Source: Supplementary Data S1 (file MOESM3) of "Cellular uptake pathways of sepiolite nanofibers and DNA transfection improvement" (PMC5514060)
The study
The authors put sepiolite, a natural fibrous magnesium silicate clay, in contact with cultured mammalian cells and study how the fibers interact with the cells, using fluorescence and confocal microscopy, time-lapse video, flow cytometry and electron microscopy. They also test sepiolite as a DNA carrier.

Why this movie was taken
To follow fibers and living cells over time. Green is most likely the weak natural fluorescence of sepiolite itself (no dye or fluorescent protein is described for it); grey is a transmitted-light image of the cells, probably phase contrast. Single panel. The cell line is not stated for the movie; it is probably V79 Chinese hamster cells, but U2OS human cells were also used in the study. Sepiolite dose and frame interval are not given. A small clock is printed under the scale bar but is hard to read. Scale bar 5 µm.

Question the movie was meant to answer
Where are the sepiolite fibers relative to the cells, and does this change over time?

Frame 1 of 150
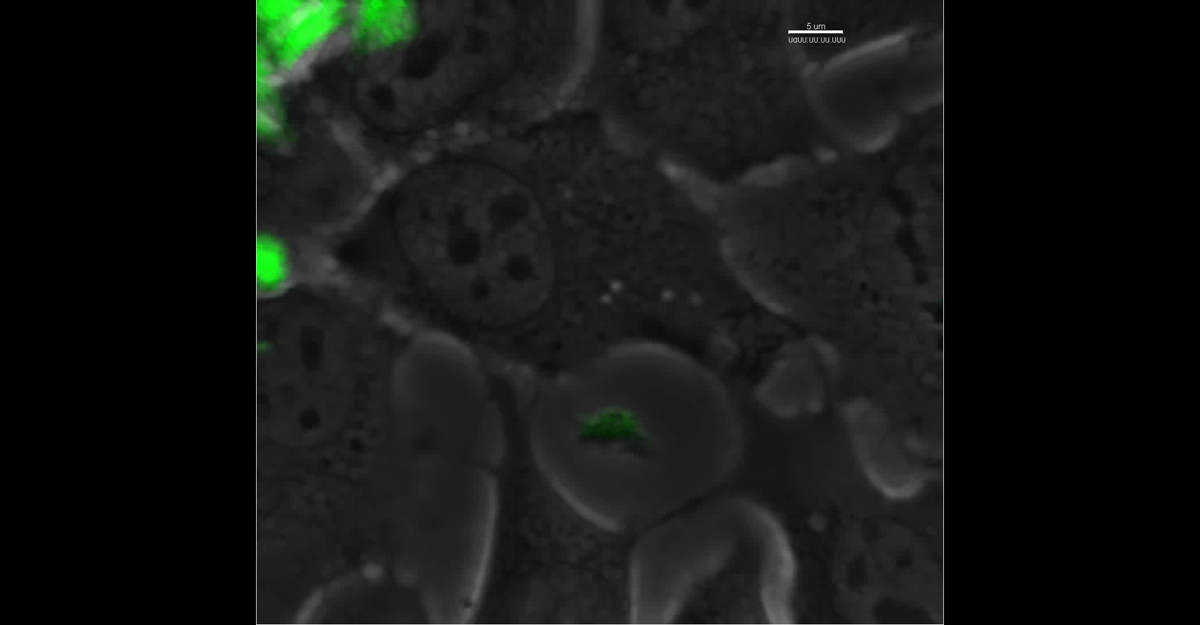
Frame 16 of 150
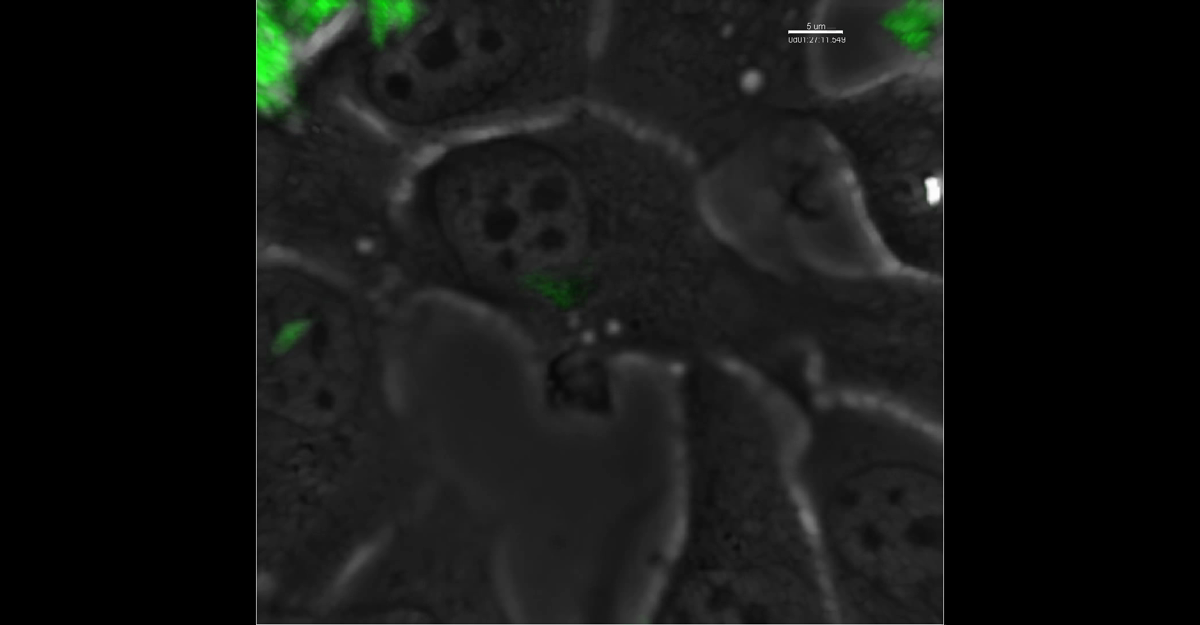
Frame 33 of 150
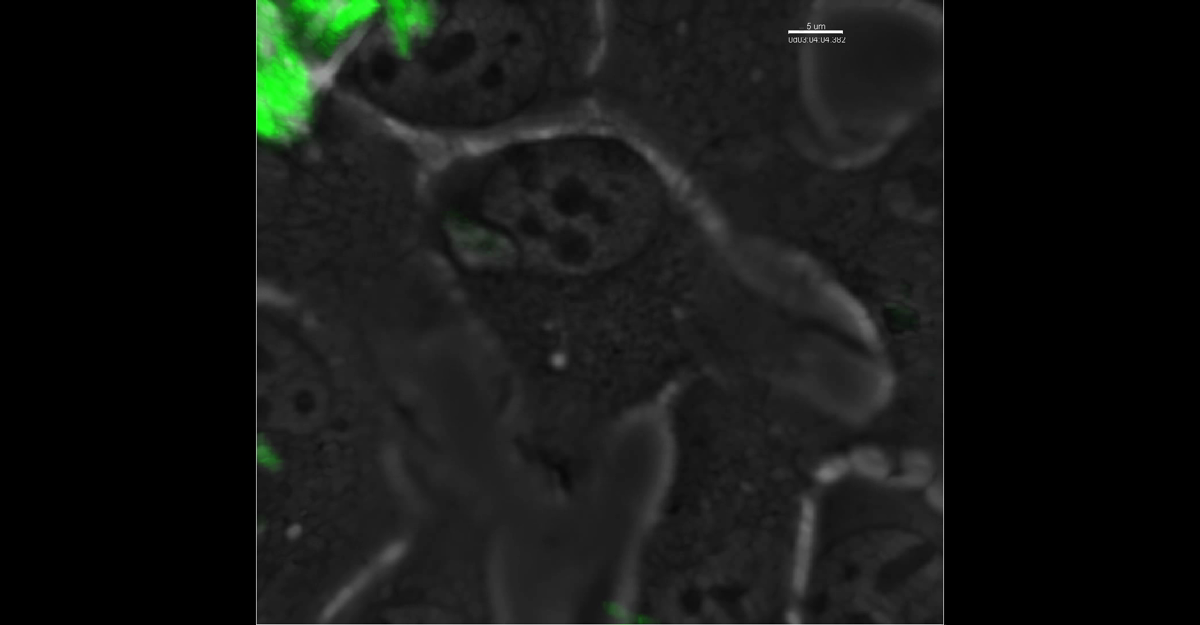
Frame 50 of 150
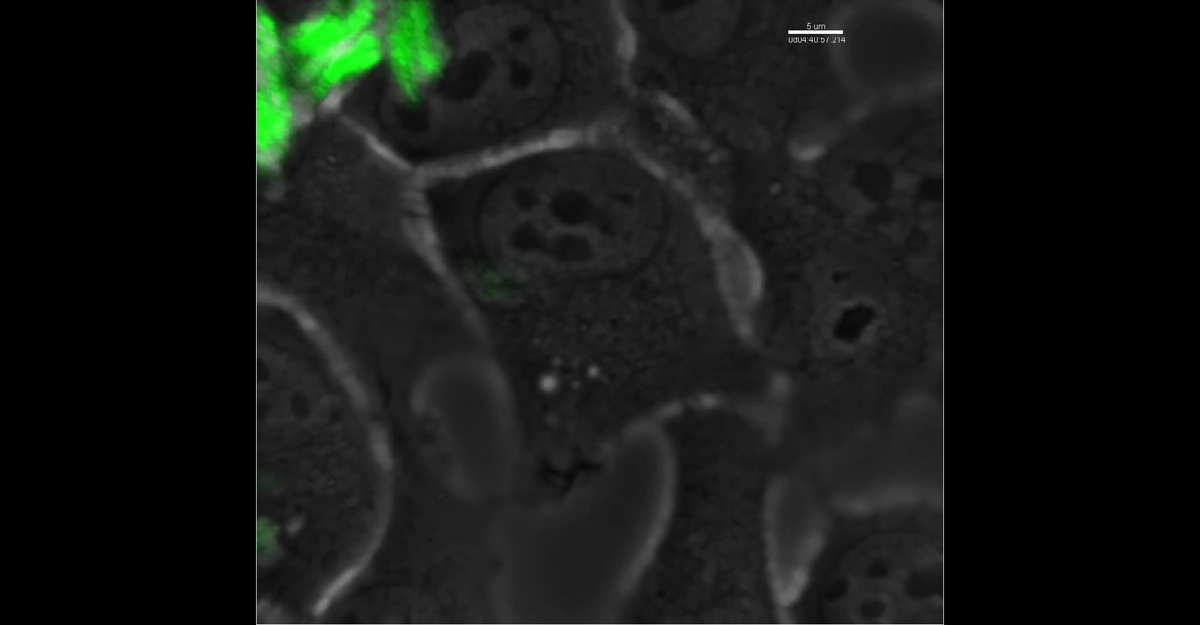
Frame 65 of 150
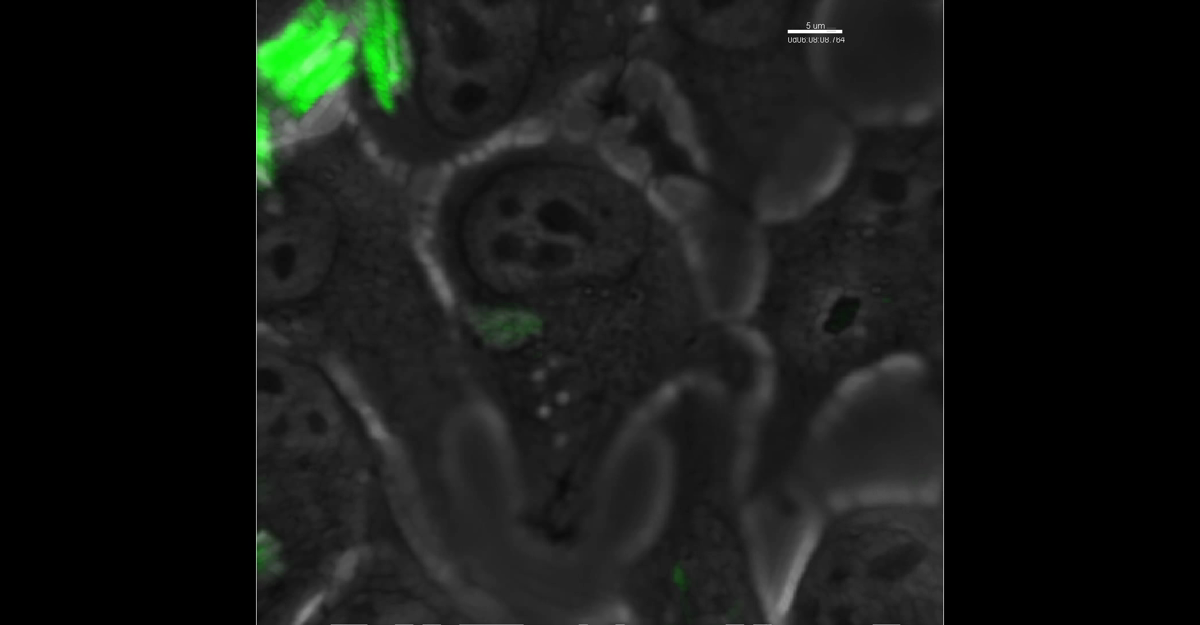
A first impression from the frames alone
Reversible nuclear indentation around a clay-filled pocket. Seen: by frames 26-35 the aggregate sits in a sharply outlined pocket and the nuclear edge curves around it. The pocket outline fades, and by frames 47-52 the nucleus is a smooth oval with the clay just outside. Inference: a stiff cargo may press on the envelope and then be released without lasting deformation. Loss of the pocket outline could mean a change in the compartment (rupture, shrinkage or exocytosis) or only a focus shift.

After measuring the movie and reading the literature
Swallowed clay dents the nucleus, then moves off
In one hamster cell, a swallowed lump of clay in a fluid-looking pocket lies in a 1-2 µm dent in the edge of the nucleus for about an hour, then slides away along it, and the nucleus is smooth again.

What cannot be shown comes first. This is one event in one cell, without a z-stack. A depth control on clay-free nuclei failed because the tracer cut through nucleoli, giving 2-11% of nuclear diameter against 6.5-8.2% for the dent. None of the three other movies shows a clear matching notch.

The observation itself holds. In a V79 hamster cell a lump of sepiolite sits in a phase-bright, dark-rimmed pocket, and the dark edge of the nucleus bends inward along it. The bend is about 1 µm automatically in frames 28-38, about 0.5 µm in frames 24 and 26, and 1-2 µm by eye. Elsewhere on the contour it is mostly below 0.4 µm, apart from three faults. The clock shows 9 min 41 s between images, and many frames are repeats, so the clear dent lasts about an hour.

Recovery is seen, but its moment is blurred. At frame 41 the clay dims threefold while the nucleus stays sharp, so the clay left the plane in part; in frames 43-50 it overlaps the nuclear outline. By frames 53-62 it is bright and outside the nucleus, and the old site is smooth. The pocket did not burst or leave: its outline returns round the clay in frames 60-75.

The nucleus also turned 115 degrees between frames 16 and 33 while the clay kept its place on it; later the nucleus almost stopped and the clay slid about 70 degrees along it. Droplets elsewhere in the cell did not follow that turn. Yet in MOESM2 a nucleus turned about 105 degrees by frame 38 and its clay rod lagged, so the count is 1 of 2.

The likeliest account is a vacuole wedged between nucleus and cell border that dents the nucleus until it slips into roomier cytoplasm. The dent, the turning and the smooth edge afterwards are seen. Wedging force, stiffness, attachment and cause of release are untested. A cleft already present remains possible, since the paper's electron micrograph shows one without clay.

The paper mentions the endosome and perinuclear clay, but not the dent or the turning in the passages and figures read. Lipid droplets denting nuclei (PMC10120019) and transient dents round posts (PMC9376816) are published. What is left as new is one clay-endosome case followed live.

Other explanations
1. Height shift only, no true dent (17%). For: clay overlaps the outline by 5-46% in frames 16-23 and up to 23% in 43-50, and fades at 41. Against: overlap is 0-5% in frames 28-38, the nuclear edge itself bends, and nuclear sharpness is unchanged.
2. Pre-existing nuclear cleft or ordinary shape change that the clay occupies (13%). For: TEM Fig 4A shows a deep cleft without fibre; the clay-free depth control failed; the edge under the clay before frame 24 is hidden. Against: the same nucleus is oval once the clay has moved.
3. Pocket rupture, shrinkage or exocytosis as the cause of recovery (under 4%). Against: the pocket is back in frames 60-75 inside the cell.
4. Movie artefact or repeated frames (under 2%). Against: at least six distinct acquisitions show the dent.

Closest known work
PMC10120019 (opened at matching passages), nearest: lipid droplets inside hepatocytes indent the nucleus. Same: an internal inclusion dents the nuclear edge. Differs: lipid, compared across cells; the passages read do not follow one dent healing.
PMC9376816 (opened at matching passages): nuclei form transient deep invaginations round microposts and keep their oval shape. Same: local reversible dent. Differs: fixed posts, moving nuclei.
PMC10907354 and PMC7563411 (search openings only): crescent nuclei beside entotic vacuoles.
PMC5514060 (source, opened): endosome and perinuclear clay.
PMC6549298 (search opening only): live asbestos phagocytosis.
Left as new: only the cargo (a clay endosome) and seeing one dent come and go with it in one live cell.

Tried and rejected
The first two contour tracers were unusable: they jumped to the bright cell rim or nucleoli, and solidity did not separate dented from round nuclei. A check crashed and was rerun as a check. The first rotation estimate was replaced by registration, which agreed. The clay-free nucleus control failed because the tracer cut through nucleoli. Pocket loss was rejected because it returns. Turning of clay with the nucleus as a general behaviour was rejected: 1 of 2.

